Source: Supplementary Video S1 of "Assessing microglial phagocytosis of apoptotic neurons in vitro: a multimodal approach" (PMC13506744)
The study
The authors set up assays in which primary brain microglia from 6- to 8-week-old mice are given human SH-SY5Y neuroblastoma cells ("dead neurons") killed by UV irradiation, and uptake is measured by flow cytometry, immunostaining and live imaging.

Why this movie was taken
It belongs to the live-imaging assay. UV-irradiated SH-SY5Y cells were stained with pHrodo Red, a dye that brightens at low pH, as in a phagolysosome; freshly isolated microglia were seeded on top in medium without M-CSF. Single panel: phase contrast in grey, pHrodo in red-orange. No Annexin V treatment is mentioned for this movie. The microglia carry no visible marker and nothing is labelled in the frames. The methods give one image every 5 min after a 4 h delay, at 37°C and 5% CO2; whether this file follows that exactly is not stated. No clock or scale bar is visible.

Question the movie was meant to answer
How do the cells behave and interact over time, and does the pHrodo signal change, where and when?

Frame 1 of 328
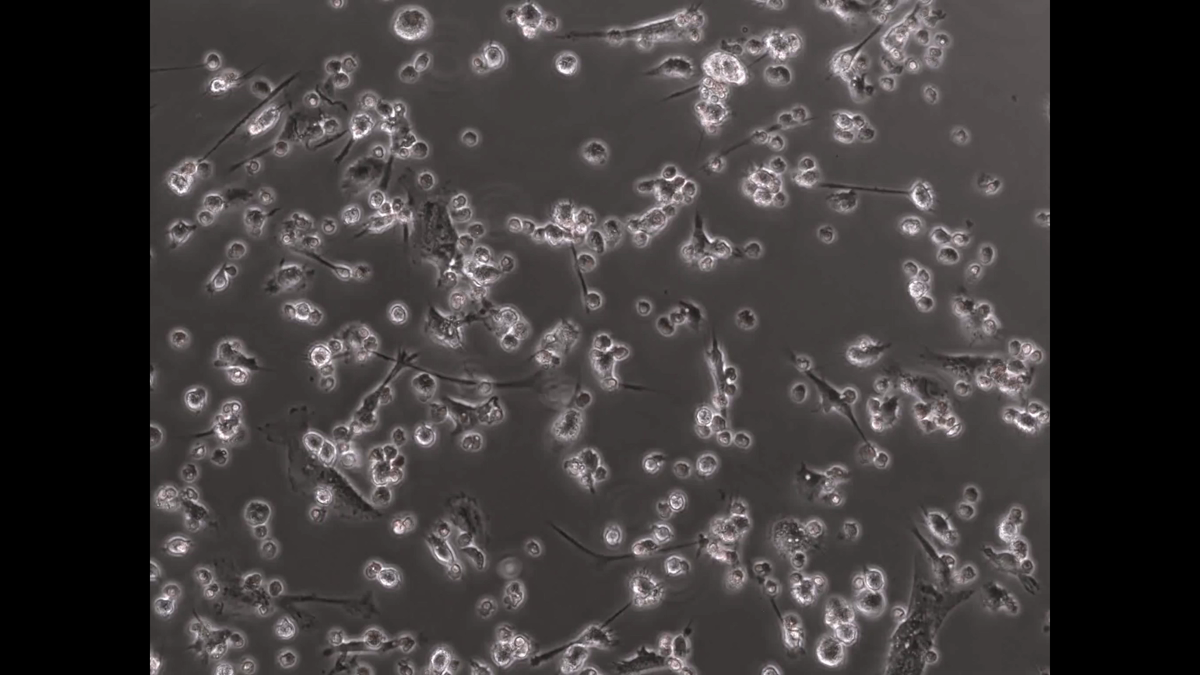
This culture pairs a scavenger with its prey: mouse microglia seeded onto UV-killed, pHrodo-stained SH-SY5Y cells. Dying cells generally expose phosphatidylserine, which phagocytes recognise directly or through bridging proteins such as MFG-E8 and Gas6. Actin then drives a membrane cup around the corpse, and the sealed phagosome acidifies as it gains V-ATPase and fuses with lysosomes. pHrodo brightens in that acid, so the experiment asks when and where prey moves from merely touching a microglia to sitting in an acidified compartment.

Two populations can be told apart by form, though neither is marked. The adherent cells, thin and bipolar or broad and granular, are probably microglia, although a few very large flat ones could be other glia or surviving SH-SY5Y cells. The many small round cells, single or in grape-like clumps, are probably mostly corpses, perhaps with some unspread microglia among them.

Contact is already widespread: round cells cluster on the bodies of spread cells and sit along their long processes. This fits capture having begun before recording, but seeding by chance next to corpses would look similar. pHrodo is only faint, with weak patches in some clusters, so little prey appears strongly acidified yet. Overlap in a single plane cannot show engulfment.

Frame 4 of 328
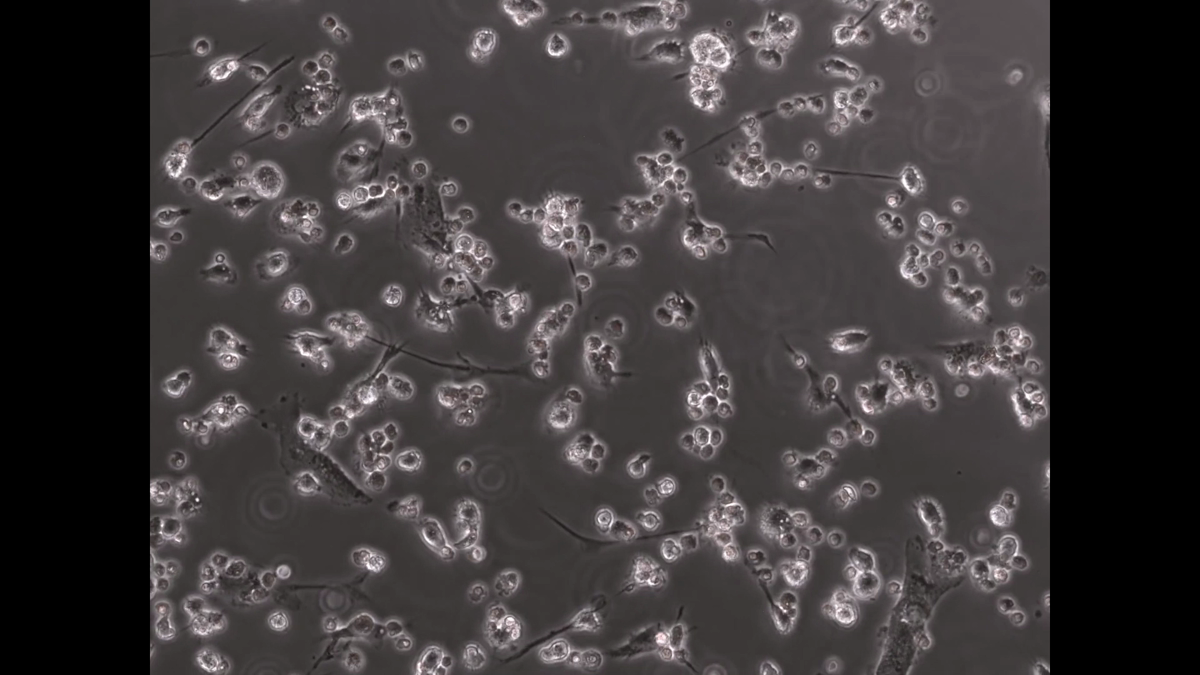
The adherent cells are actively remodelling, and this gathers round cells into tighter groups before pHrodo reports much acidification. In the left part of the culture, a process linking a cluster to a small cell at its far end shortens step by step until that cell sits against the cluster, which fits actomyosin-driven retraction, although the end cell could instead be the microglia's own body moving in. Nearby, a broad, flat cell draws in its margins and becomes a compact cell packed with round bodies. Near the centre, another cell extends a new thin process, probably by actin-driven protrusion.

A bright round cell beside the long branched process flattens and puts out fine spikes, so some round cells are indeed live and still spreading, as suspected. The largest flat cells barely change shape.

pHrodo stays faint, with no clear gain. Gathering therefore outpaces detectable acidification, and whether the clustered bodies are internalised remains unresolved.

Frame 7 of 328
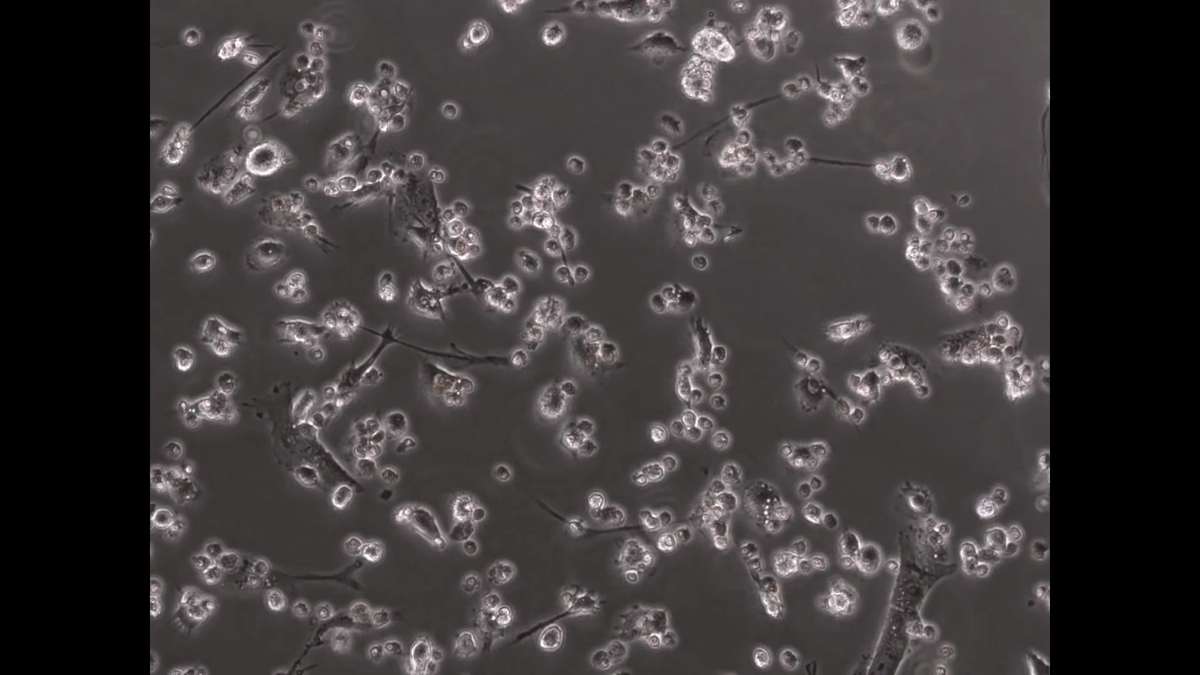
The microglia-like cells keep probing in both directions, and bodies already in contact change arrangement faster than pHrodo rises. Near the centre, the thin process noted earlier is drawn back into its cell, so it was probably a short-lived exploratory protrusion without a stable contact. Meanwhile, in the left part of the culture, a compact cell carrying round bodies flattens and pushes spiky extensions from one end, and another spreads a broad sheet beside its cluster. Both fit renewed actin-driven spreading while holding prey.

Gathering is not one-way: a tight group below the centre loosens into a chain along its elongating cell. One large, round granular cell shifts abruptly, vanishes and a similar one reappears, more like a loosely attached cell carried by fluid than crawling, so passive drift may also bring cells together.

A few clusters look slightly warmer in pHrodo, but the change is too small to establish new acidification or engulfment.

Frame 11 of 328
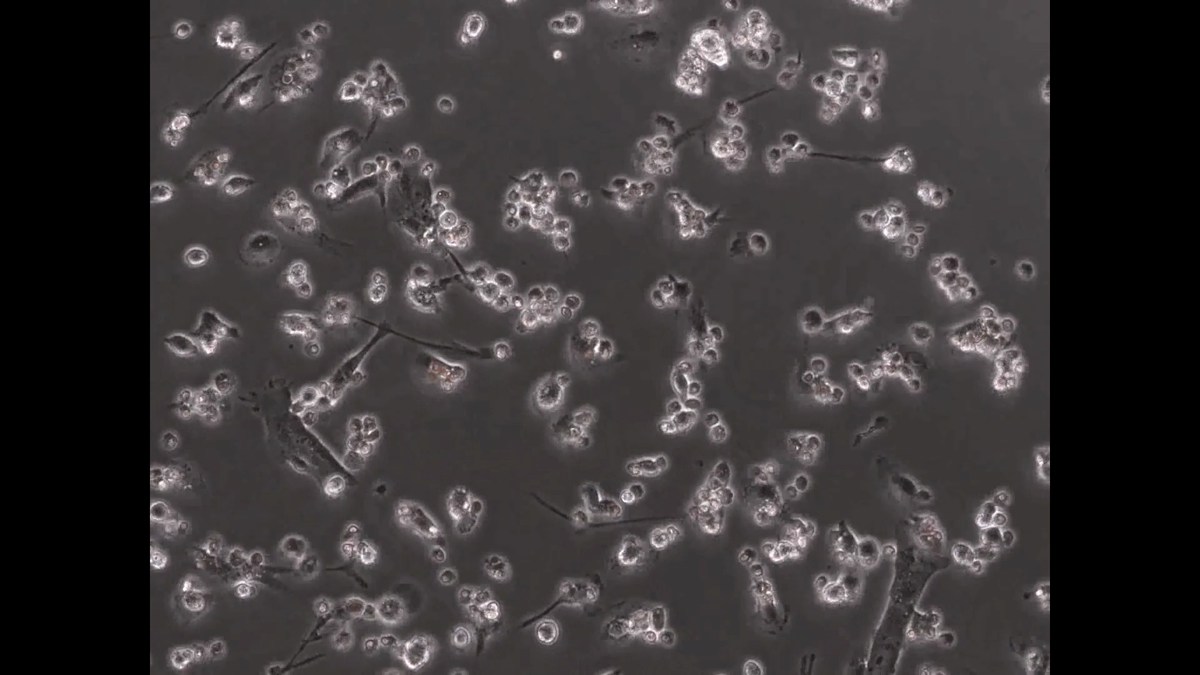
Acidification now becomes locally convincing: in the broad, prey-laden cell just below the long branched process, pHrodo strengthens over successive frames and stays concentrated among its packed bodies. This is the best evidence so far that some prey material has reached an acidic compartment, probably a phagosome maturing through V-ATPase activity and lysosome fusion. Most clusters stay faint, so maturation is not synchronous. Because the cell already held its bodies at the previous note, uptake may have come earlier, and no cup closure can be seen.

Gathering continues elsewhere. On the right, a pair of round cells joins a loose band, which then separates into compact groups, as if pulled toward different microglia, although adhesion between corpses could contribute. Below them, a flat granular cell withdraws its processes and becomes compact with round bodies against it, fitting contractile retrieval. The long straight process nearby holds its length, so retraction is selective. Isolated round cells still come and go abruptly, supporting drift as another source of contacts.

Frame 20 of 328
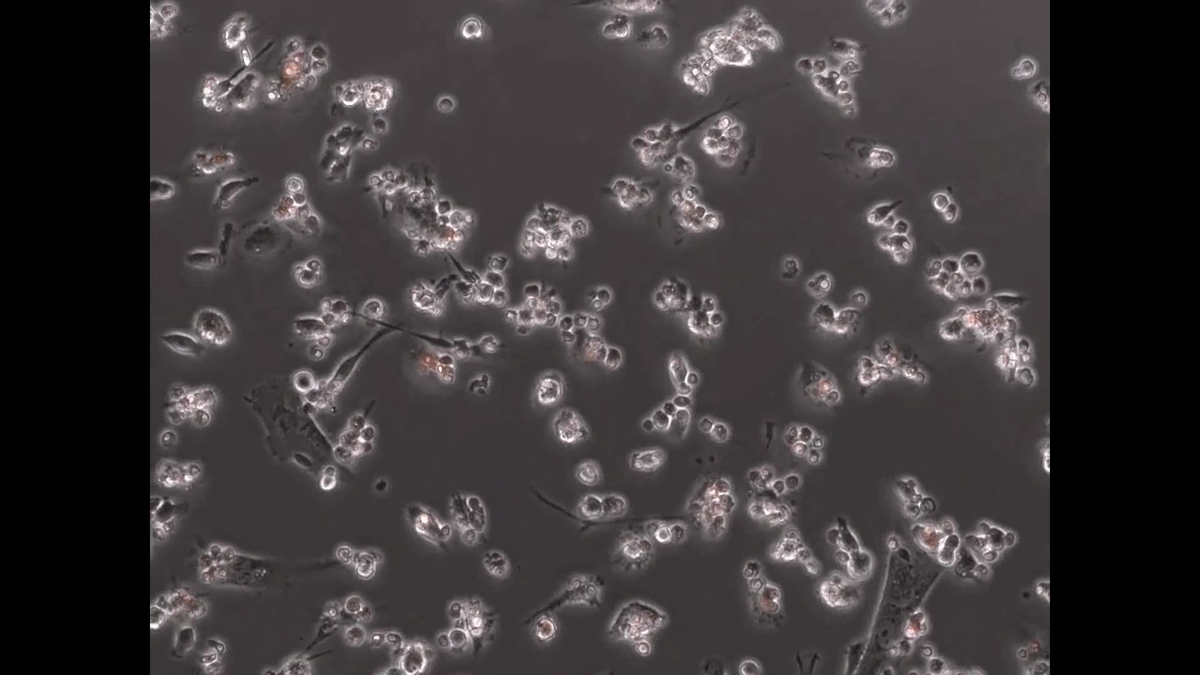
Acidification is now spreading from one cell to many, so phagosome maturation has become a feature of the population. pHrodo strengthens over successive frames in the granular cell beside the bipolar cell at upper left, in the prey-packed band at far right, and in the centre of a thinly spread cell just left of that band. The first prey-laden cell stays bright. Signal concentrates in parts of prey-packed cells while isolated round cells stay dark, which fits acidic phagosomes better than general dye brightening. Many clusters remain faint, so uptake, maturation or both are staggered.

Contact is still reversible. The long straight process on the right first loses the round cells at its tip, stays extended with a free end, then thins and collapses into a short, ragged fringe. Its earlier stability was therefore temporary. Loss of the tip contact may have released anchorage, letting actomyosin pull it in, though the sequence alone cannot prove this. The freed cells seem to join groups nearer the centre, so prey can apparently pass between microglia before being taken up.

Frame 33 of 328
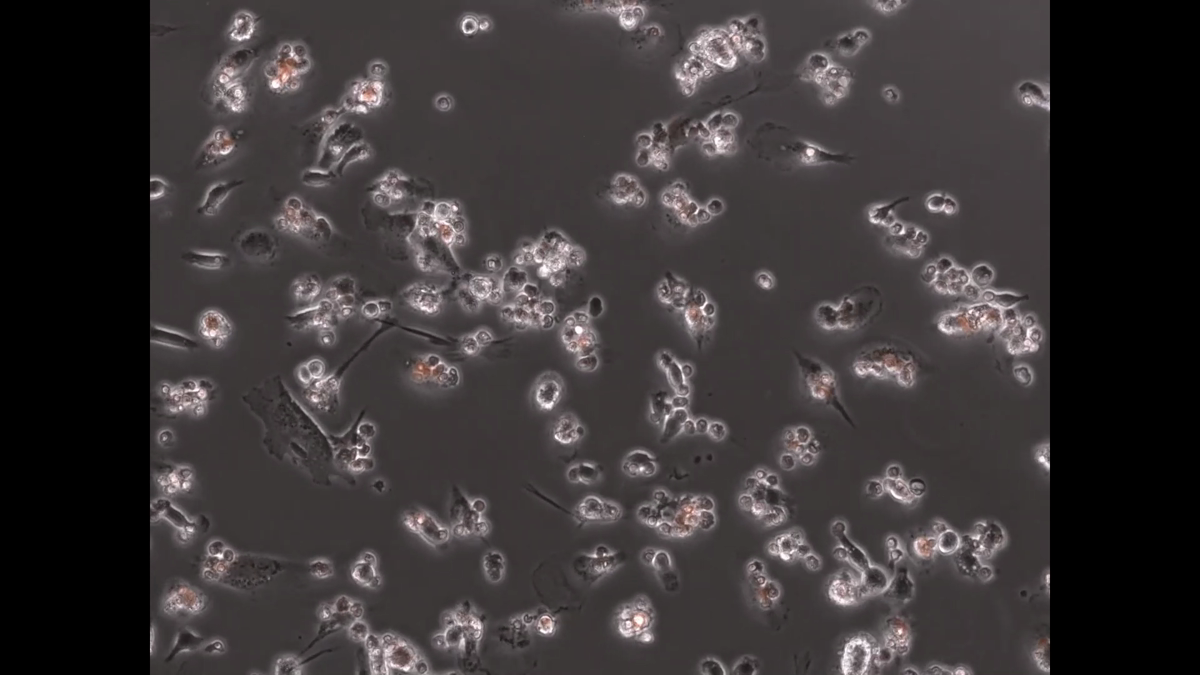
Cells carrying acidified material are now seen to be alive and motile, which supports phagosome maturation inside active phagocytes. On the right, the granular cell left of the prey-packed band keeps pHrodo in its body while it pushes out two tapering processes and becomes bipolar. More cells join: signal rises in the cluster right of the first bright one at upper left, in a round granular cell near the left edge and in a compact cell low in the centre, and the total signal roughly doubles over the interval. Brightening at different times fits staggered uptake or acidification.

Spreading continues alongside. A cell above the band spreads a thin sheet. One below the centre throws out a broad, very thin veil by frame 28 and still holds it at frame 33 while its body begins to lengthen, as expected of actin-driven exploration that is being sustained.

The large flat cell at lower right narrows at frame 29 and has collapsed by frame 30, and a rounded granular cell then appears near its base. Its earlier stability was therefore temporary. Contraction, detachment or mitotic rounding could explain this. The pHrodo-positive cluster overlapping it remains nearby, so that cluster was probably not inside it.

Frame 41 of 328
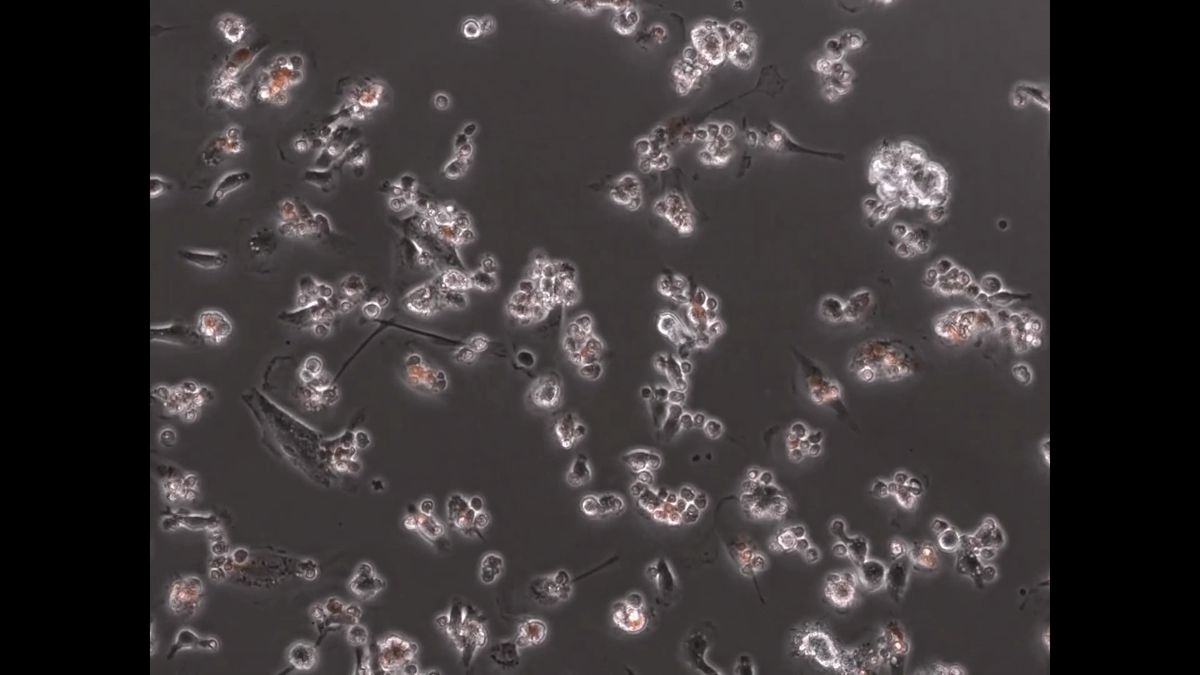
Loosely attached prey is still arriving while the phagocytes already holding acidified material continue to crawl, so new encounters overlap with digestion. A bright oval body appears free in the open area right of centre, is gone by the next step, and a similar one then lodges in the pHrodo-positive central cluster and stays. This fits drift followed by adhesion, though identity cannot be proved across the jump. A much larger refractile clump lands abruptly over small cells at upper right between two frames; it is far too fast for crawling or growth, and is probably a floating aggregate, whose cells could be dead, living or both.

At lower right, a pHrodo-positive cell becomes elongated with a thin trailing process, and the upper-left bipolar cell gains signal in its body. The right-hand prey-packed cell also strengthens slightly, and the total signal is still climbing, by about a fifth since the previous note, so new acidification continues at a slower pace.

The broad flat cell at left narrows into a spindle within a few frames, probably by actomyosin contraction, so its stability was temporary too. At upper centre, a long process ends in a small spread fan, consistent with exploratory actin assembly at its tip.

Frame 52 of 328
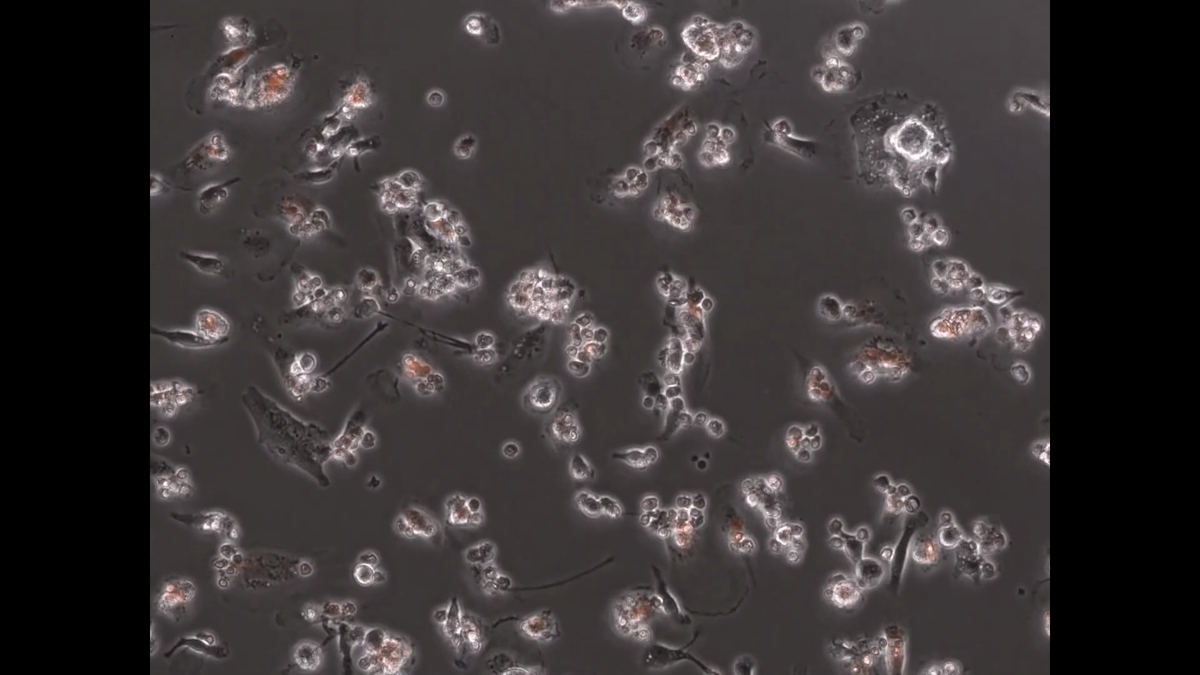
The refractile clump at upper right settles and spreads, so it contains living cells. Its bright bodies merge into a tall central mound while a granular sheet widens around it with ragged, ruffled edges, as expected when integrin adhesion and actin assembly flatten a newly attached cell. Whether it is a microglia, another glial cell or a surviving SH-SY5Y cell is unclear. It shows little pHrodo, so the mound is not evidence of acidified prey.

Elsewhere, pHrodo-positive cells remain active while the total signal keeps climbing, by roughly a tenth to a sixth, so acidification is slowing but has not stopped. At upper left, two of them come together beneath a broad sheet; at lower right, the trailing process of another becomes a long, curved thread. The upper-centre fan withdraws, so it was transient.

The oval body on the central cluster swings out on a narrow neck, returns, then is no longer distinguishable. Its capture was insecure, and loss or uptake would both fit.

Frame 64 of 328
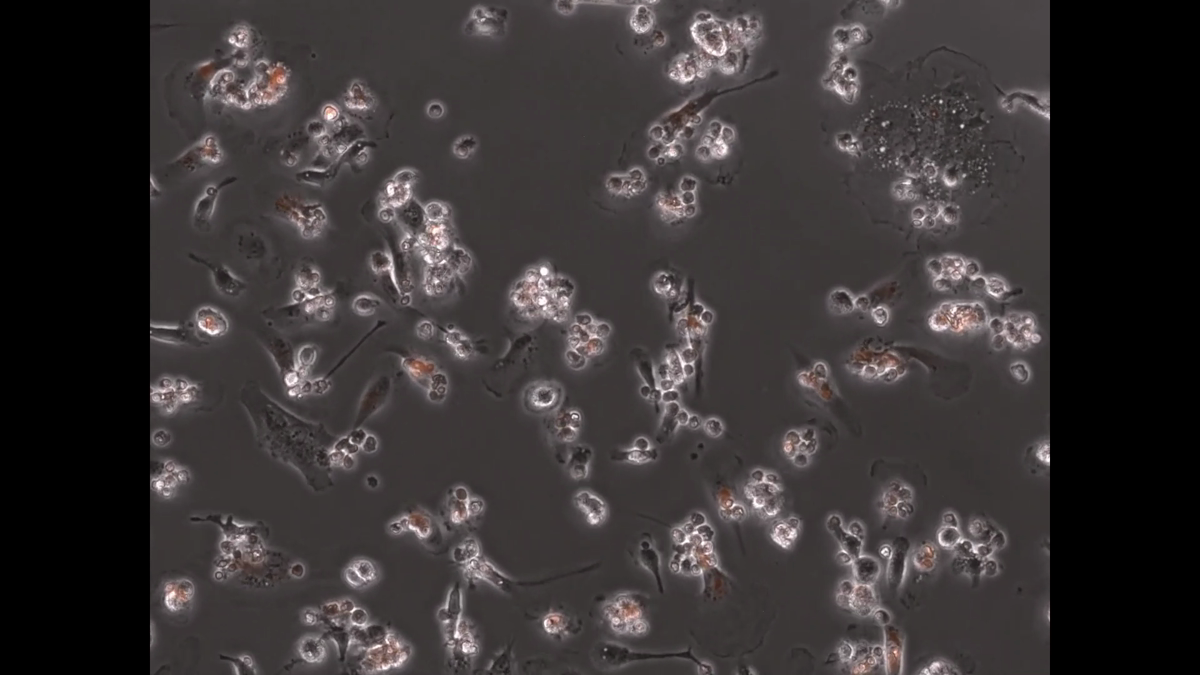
The newly settled cell at upper right finishes flattening. Its tall central mound slumps to one side and is gone within a few steps, leaving a wide, thin disc full of small refractile granules. Actin assembly and new integrin adhesions probably drive its thin, ruffled margin outward until it reaches the cluster below. The small bipolar cell to its left shortens, meets that margin and stays there as a compact body. Only faint specks of pHrodo appear among the granules, so most are probably not acidified prey.

Acidified material also proves able to leave a host. At upper left, a round, corpse-sized pHrodo-bright body separates from the granular cluster right of the first bright one between frames 62 and 63; the cluster's peak signal halves, while the body stays about as bright as the cluster was. pHrodo should fade in neutral medium, so the body is probably still enclosed in an acidic compartment, perhaps in a small phagocyte peeling away, rather than naked expelled prey.

Beside the pHrodo-rich group left of the prey-packed band, a broad fan spreads from a darker body whose signal is faint, so it may be a neighbour leaving the group. Total pHrodo now levels off.

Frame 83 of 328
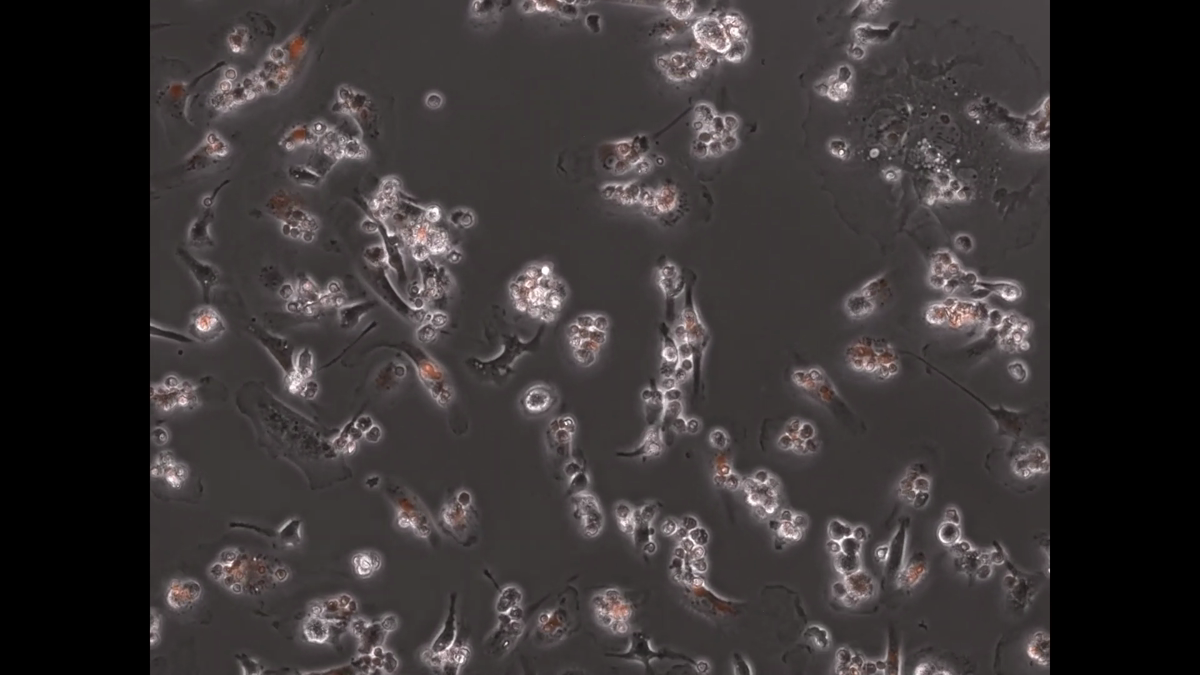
Crawling phagocytes now pull away from dense prey groups, showing that some apparent single cells were several cells together. On the right, the fan beside the pHrodo-rich group lengthens into a cell body with only faint signal that travels toward a lower cluster, trailing a long thread. The bodies left behind keep their pHrodo signal, which suggests that they remain in acidic compartments, perhaps inside a second phagocyte. At lower left, a dark, branched cell similarly leaves a pHrodo-positive cluster.

At upper left, the paired cells separate. One elongates with signal concentrated in its body, while most adjoining round bodies stay dim, consistent with internalised prey beside bound but unacidified prey. Nearby, the bright body that had broken away slides along the neighbouring cells until about frame 73 and joins a small compact group, with no loss of brightness. Acidified cargo can thus be carried from one group to another.

The large upper-right sheet keeps thinning and widening, its granules become sparser and more central, and two large nuclei now show through, so it is either binucleate or two very flat cells. Overall pHrodo is level, so rearrangement dominates.

